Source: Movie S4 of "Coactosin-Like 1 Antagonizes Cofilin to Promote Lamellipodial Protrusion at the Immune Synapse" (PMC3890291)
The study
The authors ask what the small F-actin-binding protein COTL1 (coactosin-like 1) does to actin at the immune synapse, the contact between a T cell and an antigen-presenting cell. They deplete it in human Jurkat T cells by shRNA and put back wild-type or mutant protein.

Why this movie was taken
It is one of a set comparing empty vector, COTL1 depletion, and depletion with re-expression. Here a Jurkat T cell stably expressing GFP-actin is depleted of COTL1 and re-expresses COTL1 ABM (R73E/K75E), a mutant made to be deficient in F-actin binding. It meets a Raji B cell loaded with the superantigen SEE. Panels: top left, CMAC dye marking B cells (blue); top right, GFP-actin in T cells (green); bottom left, transmitted light (DIC); bottom right, merge. The mCherry transfection marker is not shown. Live confocal imaging, one frame every 20 s for about 33 min, started when the T cell touched the B cell. Scale bar 10 µm.

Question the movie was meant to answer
How do the T cell's actin and shape behave over time at the contact with the B cell when its COTL1 is replaced by this mutant?

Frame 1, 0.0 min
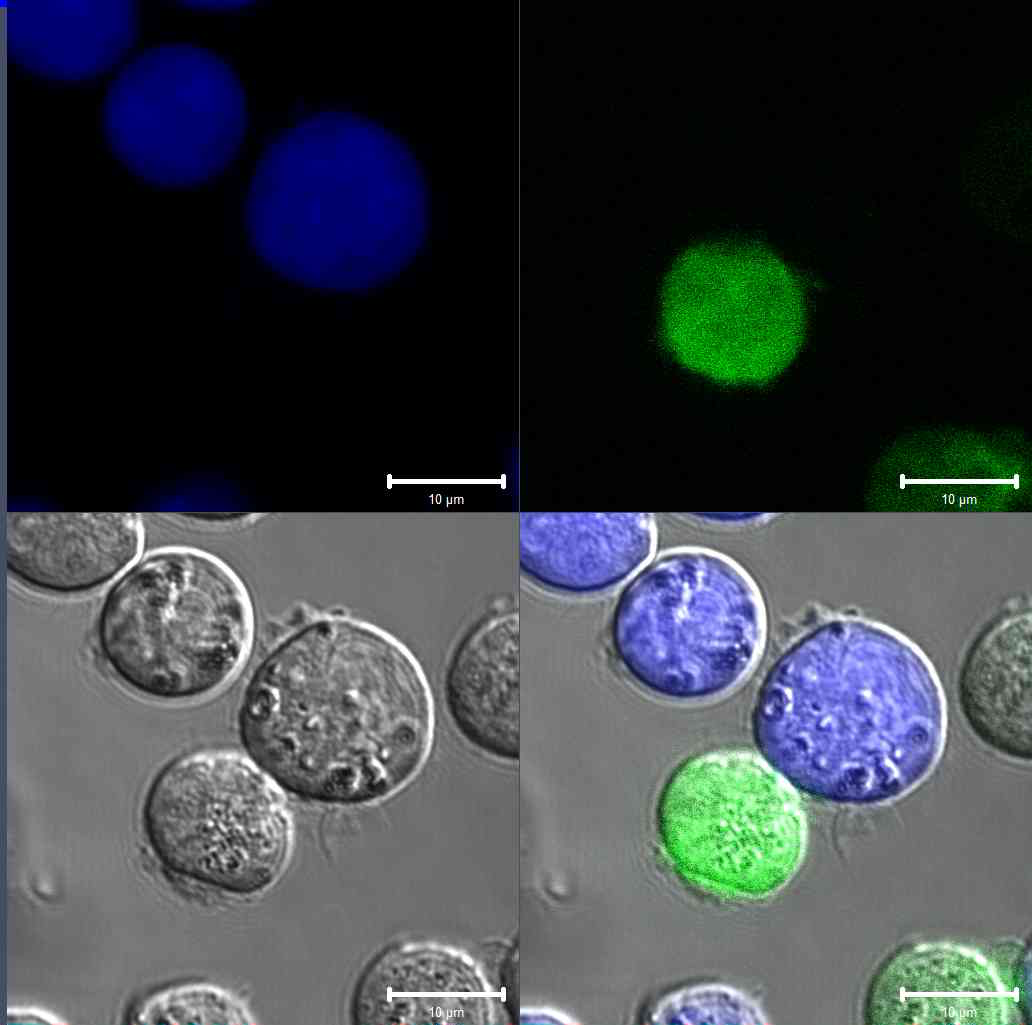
The system is a conjugate just forming between a Jurkat T cell and a larger, CMAC-labelled Raji B cell. SEE bridges MHC class II on the B cell to the T cell receptor, so the T cell responds as if it had found antigen. In T cells generally, receptor signalling through Lck, ZAP-70, LAT and SLP-76 recruits Vav and drives Rac with WAVE2, and WASP, to activate Arp2/3. The branched actin made there pushes out a lamellipodium that spreads over the partner, then settles into a peripheral ring with inward flow. COTL1 binds F-actin and, in other work, can protect filaments from cofilin. This cell carries only the R73E/K75E form in quantity, so the movie probes whether actin assembly and spreading proceed when COTL1 binds filaments poorly.

At first touch the T cell has not yet polarized. It is still nearly round and meets the B cell over a short stretch of membrane, with no broad lamellipodium. GFP-actin, which reports monomers and filaments together, fills the cell almost evenly without enrichment at the contact; only a faint wisp extends beside the B cell, probably a small exploratory protrusion. Fine surface projections remain on the side facing away, so the cortex looks largely unengaged by the synapse.

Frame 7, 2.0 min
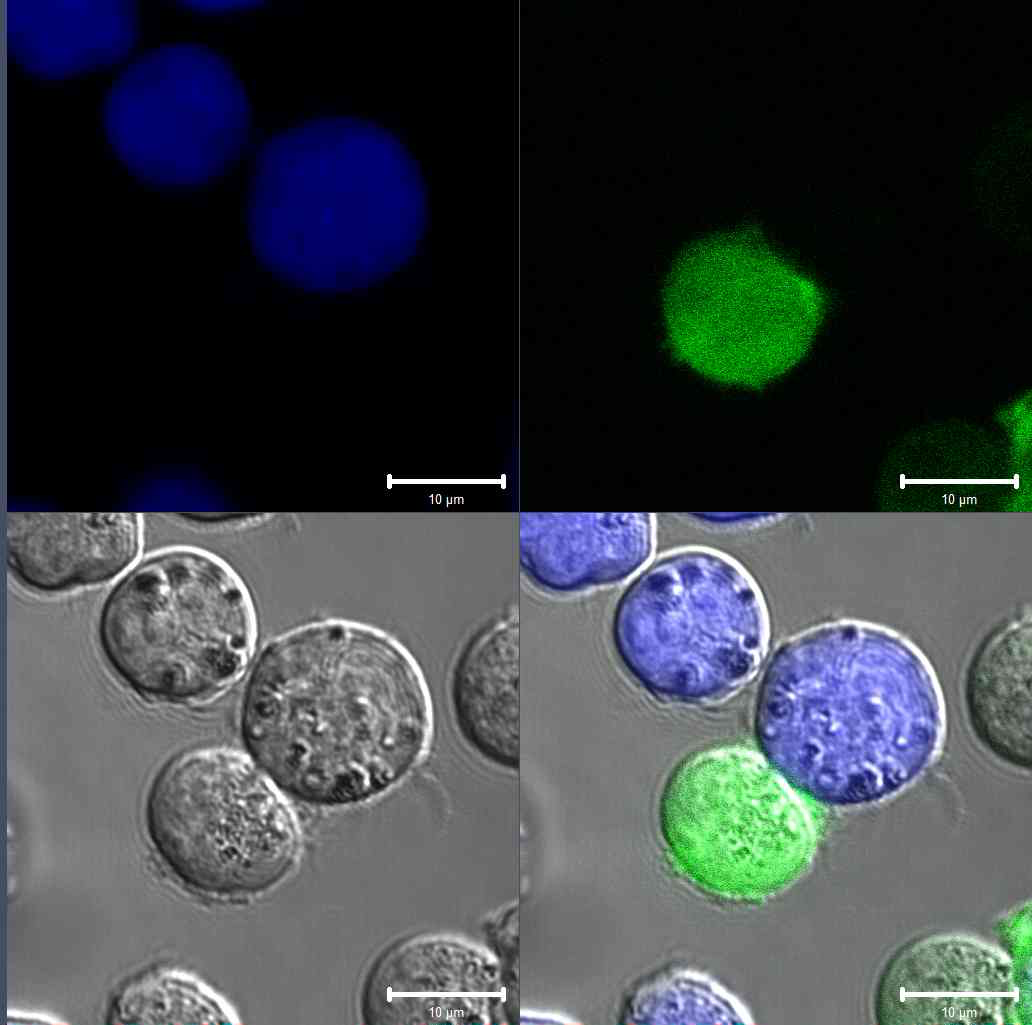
The T cell has begun to answer the B cell by pulling onto it, building actin mainly at one contact edge and moving its vesicles toward the contact. The faint wisp seen at first touch becomes a pointed, GFP-actin-rich protrusion within about 40 s, supporting its reading as an exploratory process. By 2 min its base has broadened into a wedge hugging the B cell, with a smaller point at the opposite edge. Between them the membrane has flattened, so the contact widens from about 7 to 9 µm and the cell centres come about 0.8 µm closer.

Local brightening above the diffuse monomer signal suggests new filaments, probably Arp2/3-branched actin downstream of early receptor signalling, although a thicker fold of cell could add to it. So poor filament binding by COTL1 has not blocked the first polymerization here. The actin is still a weak, one-sided patch rather than a broad sheet, and the cell body remains rounded.

The vesicle cluster, central and partly toward the rear at touch, lies roughly 1 µm closer to the B cell by 2 min. Part of this is the whole cell drawing in, but the cluster also shifts within the cell, probably early centrosome-linked polarization, which in other T cells begins within a minute (PMC4448150).

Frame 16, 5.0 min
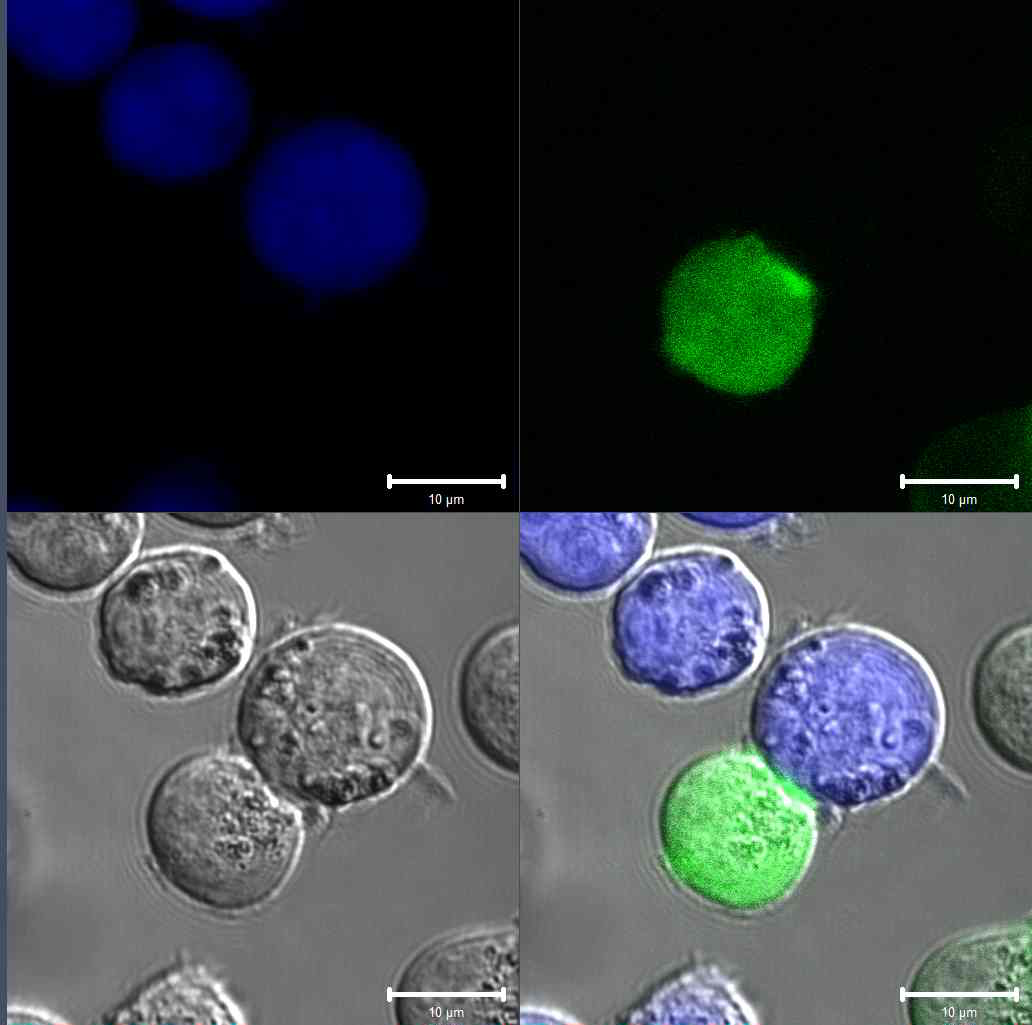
The T cell is concentrating its contact actin rather than spreading it. From about 4 min the one-sided wedge of GFP-actin becomes a short, bright band pressed against the B cell, some 3.5 µm long and 1.5 µm deep at 5 min, while its pointed outer edge has drawn in slightly. Brightening without outward growth suggests that filaments are accumulating, probably through continued Arp2/3 nucleation under the engaged receptors, but are not being turned into a wide lamellipodium. The contact is slightly shorter than at 2 min, about 8.4 rather than 9 µm. A small spike of GFP-actin stands at its opposite edge from about 3 min but is already sinking by 5 min, and the cell body is still round.

So cells carrying this mutant can still enrich actin locally. Weak filament protection could limit spreading, but a single optical plane and a single cell cannot show that. The vesicles now gather in the contact-facing half of the T cell.

The B cells are active too, extending and retracting thin processes. A small, nearly GFP-free projection beside the bright band carries faint CMAC, so it probably belongs to the B cell, not to T cell spreading.

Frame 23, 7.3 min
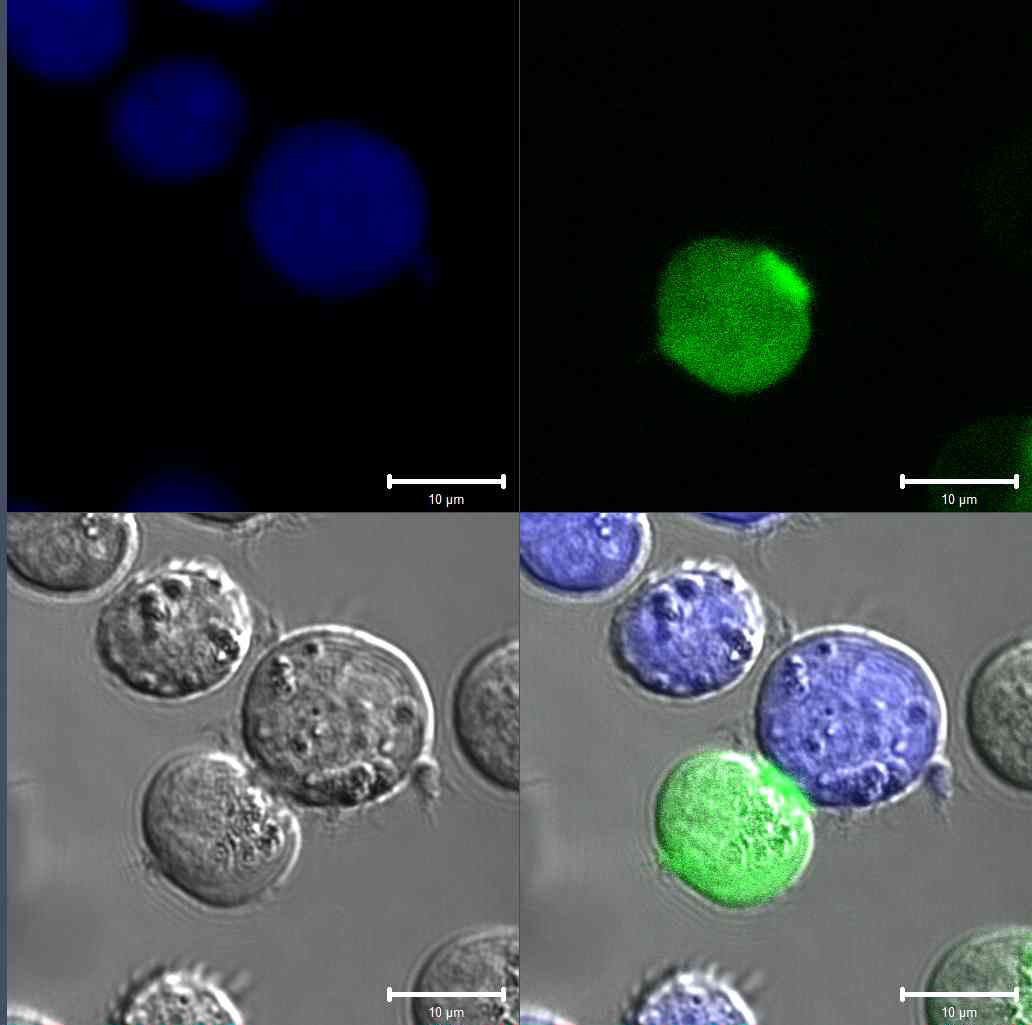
The T cell is filling its contact with actin while the contact itself shrinks. The GFP-actin band, confined to one edge at 5 min, has lengthened inward from about 3.6 to 5.1 µm and thickened, and by 7 min it spans most of the flattened face. Meanwhile the small point at the opposite edge has drawn in by about 6 min, leaving a rounded shoulder, and the contact has narrowed from about 8.4 to 7 µm. The actin is therefore becoming more even across a synapse that is losing ground on its partner.

Continued Arp2/3 nucleation under engaged receptors probably feeds the band. Without an advancing margin, new filaments may be flowing inward or turning over at the edges about as fast as they form; weak filament protection by the mutant could contribute, but this movie alone cannot test that. No clearing of actin from the centre is evident in this plane.

Vesicles remain clustered in the contact-facing half of the T cell, compatible with organelle polarization, though they were already there at 5 min.

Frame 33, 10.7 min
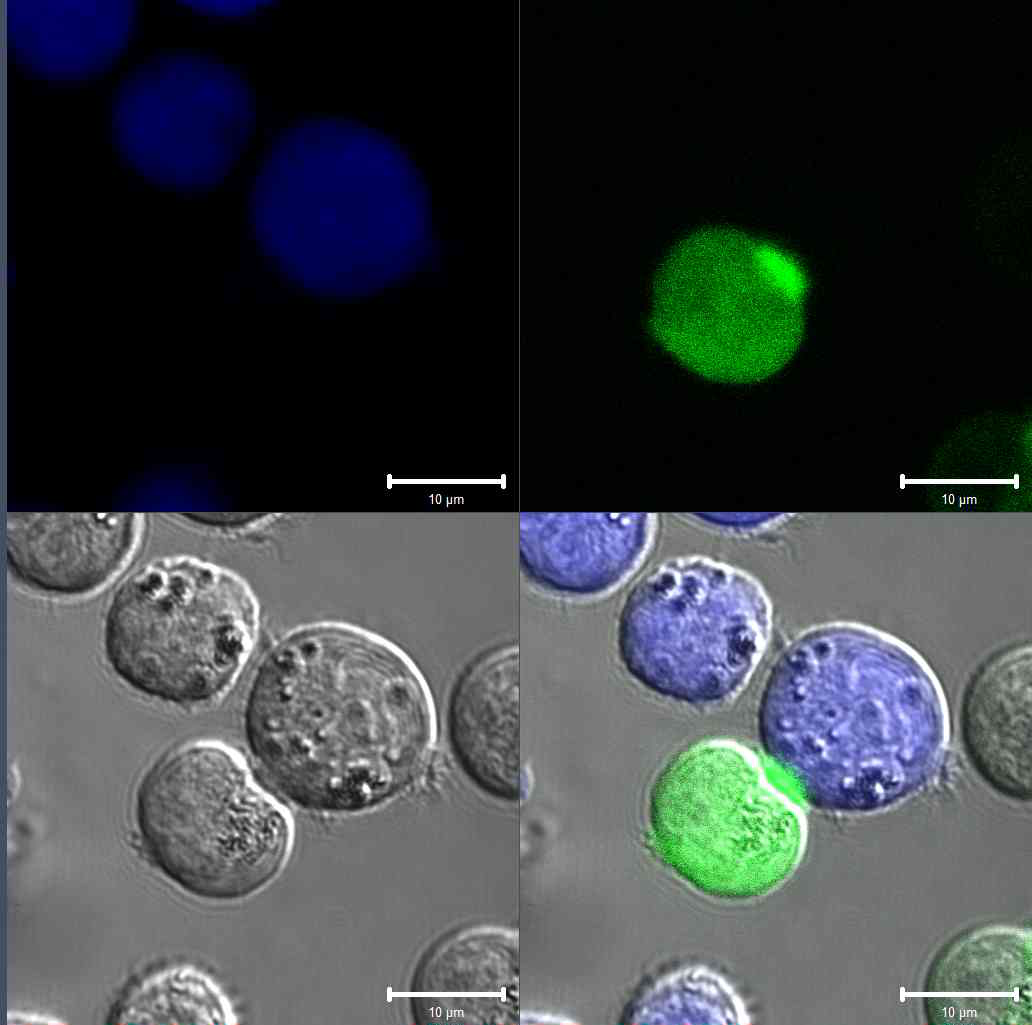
The T cell makes one more attempt to spread its contact actin, then gathers it into a deeper pad. A thin, GFP-actin-containing spike rises from one contact edge beside the B cell at 8 to 8.3 min, and the GFP-actin band lengthens with it to about 6 µm, while the contact briefly regains some 8 µm. The spike is withdrawn by 9 min. By 10.7 min the band has shortened to about 5 µm and thickened from 2.2 to 2.7 µm, and the contact is below 7 µm. Filaments are therefore still assembling and can push the margin out, but the advance does not last. Inward flow or contraction probably draws the network back; poor filament stabilization by the mutant could contribute, but is untested here.

Behind the pad, the organelle-containing cytoplasm has developed a concave edge, marked from about 9 min by a sharp DIC boundary. The pad probably is a dense filament network that excludes vesicles, and cortical tension may be rounding the body around it; a dense network alone could also create the boundary. The cell as a whole has not moved away from the B cell, and the vesicle cluster keeps about the same distance from it, so organelle docking at the synapse is not evident.

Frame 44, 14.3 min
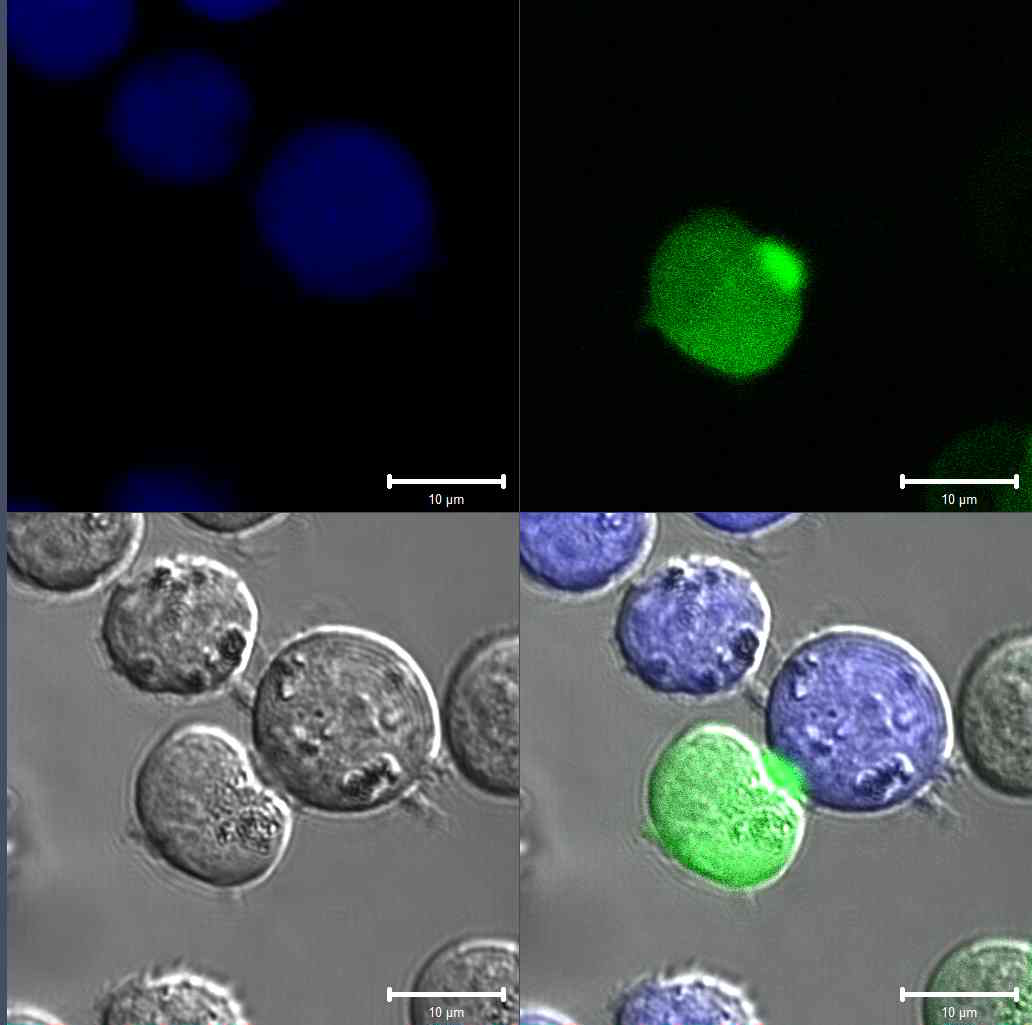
The T cell is holding its synaptic actin in place and gathering it into a compact knob, rather than letting it disperse or spread. Since 10.7 min the GFP-actin pad has stayed bright but has become shorter along the B cell and deeper, from about 2.7 to 3.1 µm, with a clearer notch beside it where the body meets the B cell. The contact has narrowed further, to about 6 µm, and no lamellipodium appears. Actin is no longer accumulating as fast as before 10 min, so filament assembly is probably coming close to balance with disassembly, while inward flow, myosin contraction or membrane tension could compact the network; GFP-actin brightness alone cannot separate these.

The body has also become slightly less round, with one shoulder rising beside the notch and a small point sharpening at the rear, suggesting uneven cortical tension. Some vesicles now lie against the pad's inner boundary, but the cluster is no closer to the B cell than at 10.7 min; the pad has deepened toward the vesicles rather than the vesicles advancing.

The B cell's processes lengthen away from the synapse without detectable GFP-actin, so they do not represent T cell spreading.

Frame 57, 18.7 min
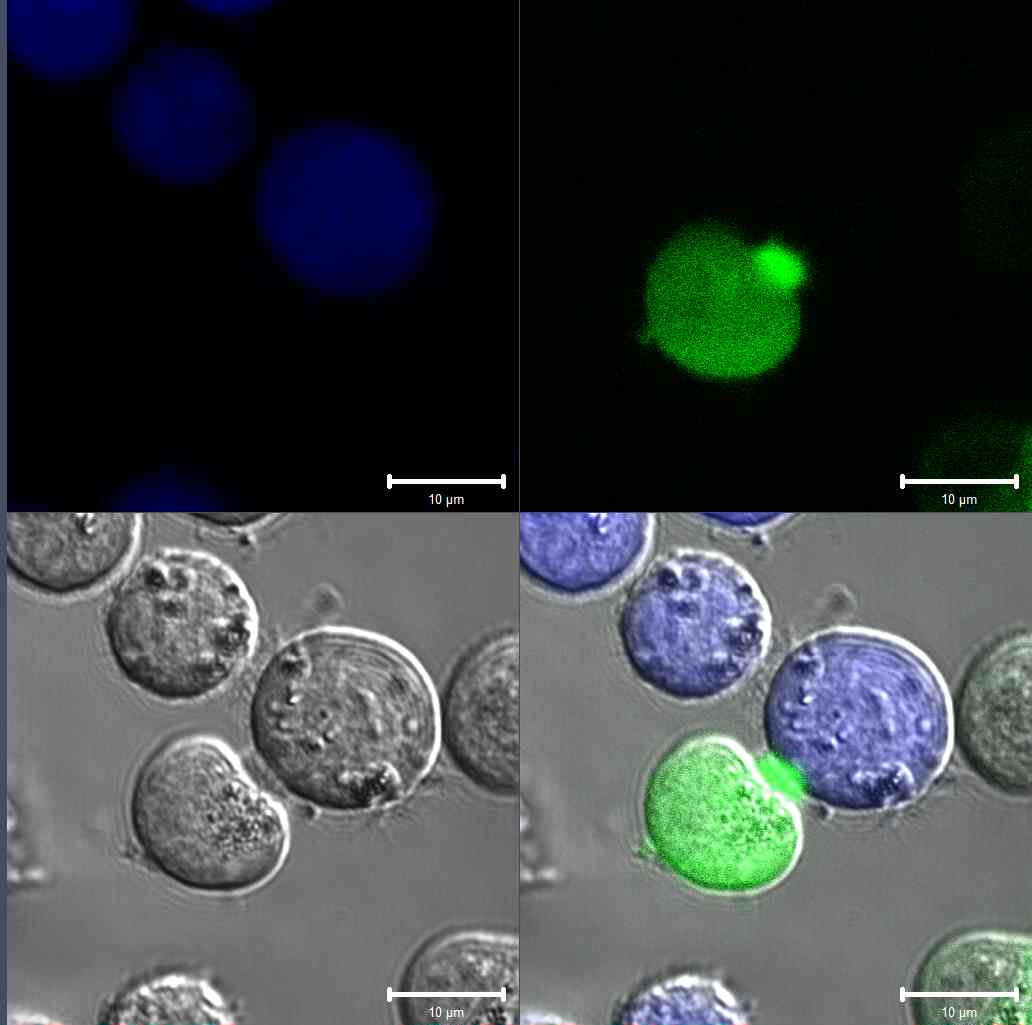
The T cell keeps its actin pad at the synapse while its body rounds up and draws back, so the pad now sits like a plug between the two cells. GFP-actin stays bright, but by 18.7 min the pad stands out from the body with an indentation on both sides, and the shoulder that had risen beside the notch has sunk. The centres of the two cells move apart by about 0.6 µm, the plug deepens to some 3.5 µm and its face along the B cell shortens from nearly 5 to about 4 µm. Cortical tension or myosin contraction probably rounds the body while adhesion holds the pad to the B cell. Sustained actin enrichment is thus accompanied by a shrinking contact, with no lamellipodium.

The vesicle cluster has loosened, with some vesicles lying close behind the pad's inner boundary but none evident within it. Because the body carries them back, even the nearest lie farther from the B cell than at 14 min. This fits a dense network that excludes them, though vesicles moving through the focal plane could look similar.

The small rear projection persists. The B cell's long process away from the synapse shortens after about 15.7 min.

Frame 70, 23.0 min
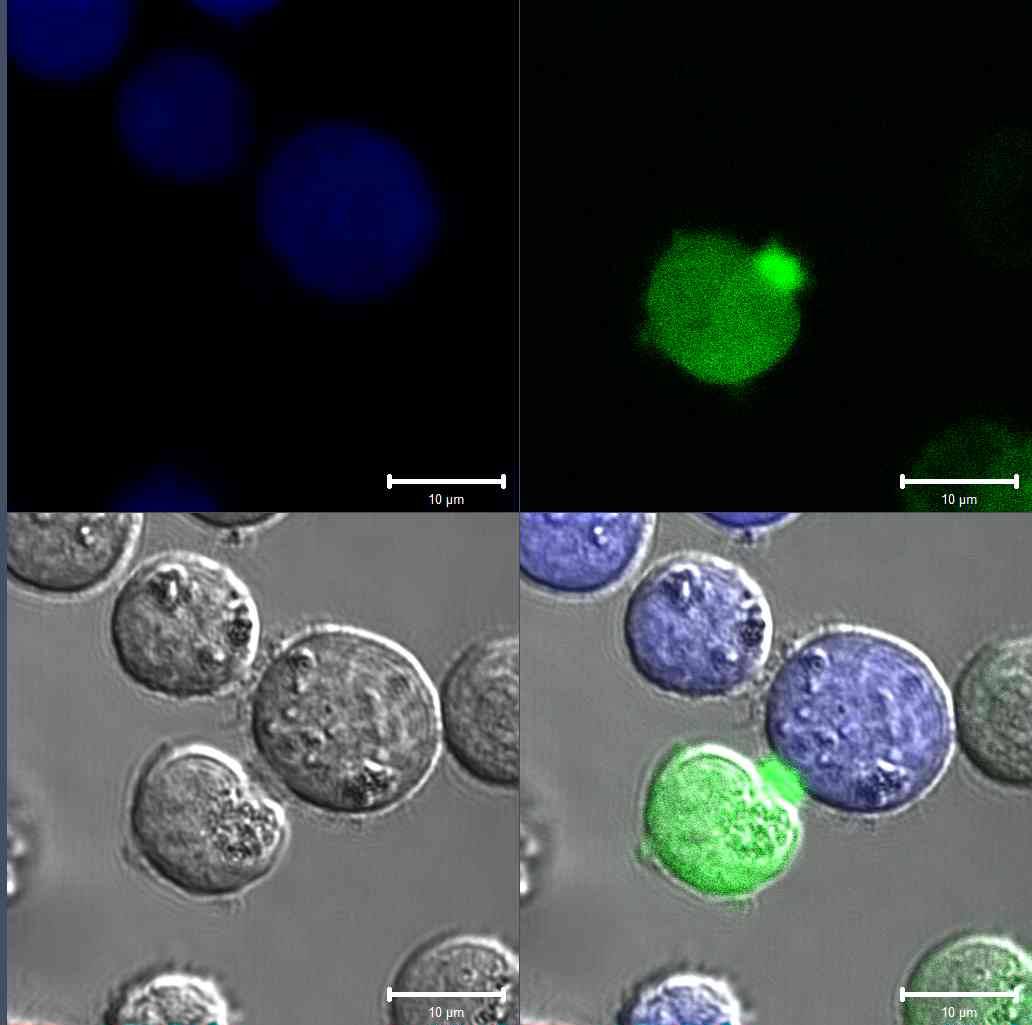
The T cell is maintaining its actin plug, with assembly and loss apparently near balance, while the rest of its cortex becomes less smooth. The GFP-actin pad keeps nearly the same size, brightness and attachment to the B cell from 18.7 to 23 min, and its face stays about 4 µm long, with no lamellipodium. Over 20 min after touch, the lack of spreading is no longer simply an early stage. Continued receptor-driven nucleation probably replenishes the pad, though slow turnover would look the same.

Away from the synapse, the rounded body becomes slightly angular after about 21 min, with a small corner on the shoulder and a faint new projection at the far side, while the older rear projection persists. Local cortical tension or weak protrusion could produce these; neither adds to the contact.

The vesicles look coarser and gather more tightly beside and behind the pad, still outside it and no nearer the B cell. Swelling, clustering or movement into focus could explain this, so directed delivery to the synapse is not supported.

On its opposite side the B cell meets a second partner: a CMAC-free, dimly GFP-positive cell, probably another T cell, closes the last gap and by 23 min begins to flatten against it, without visible actin enrichment.

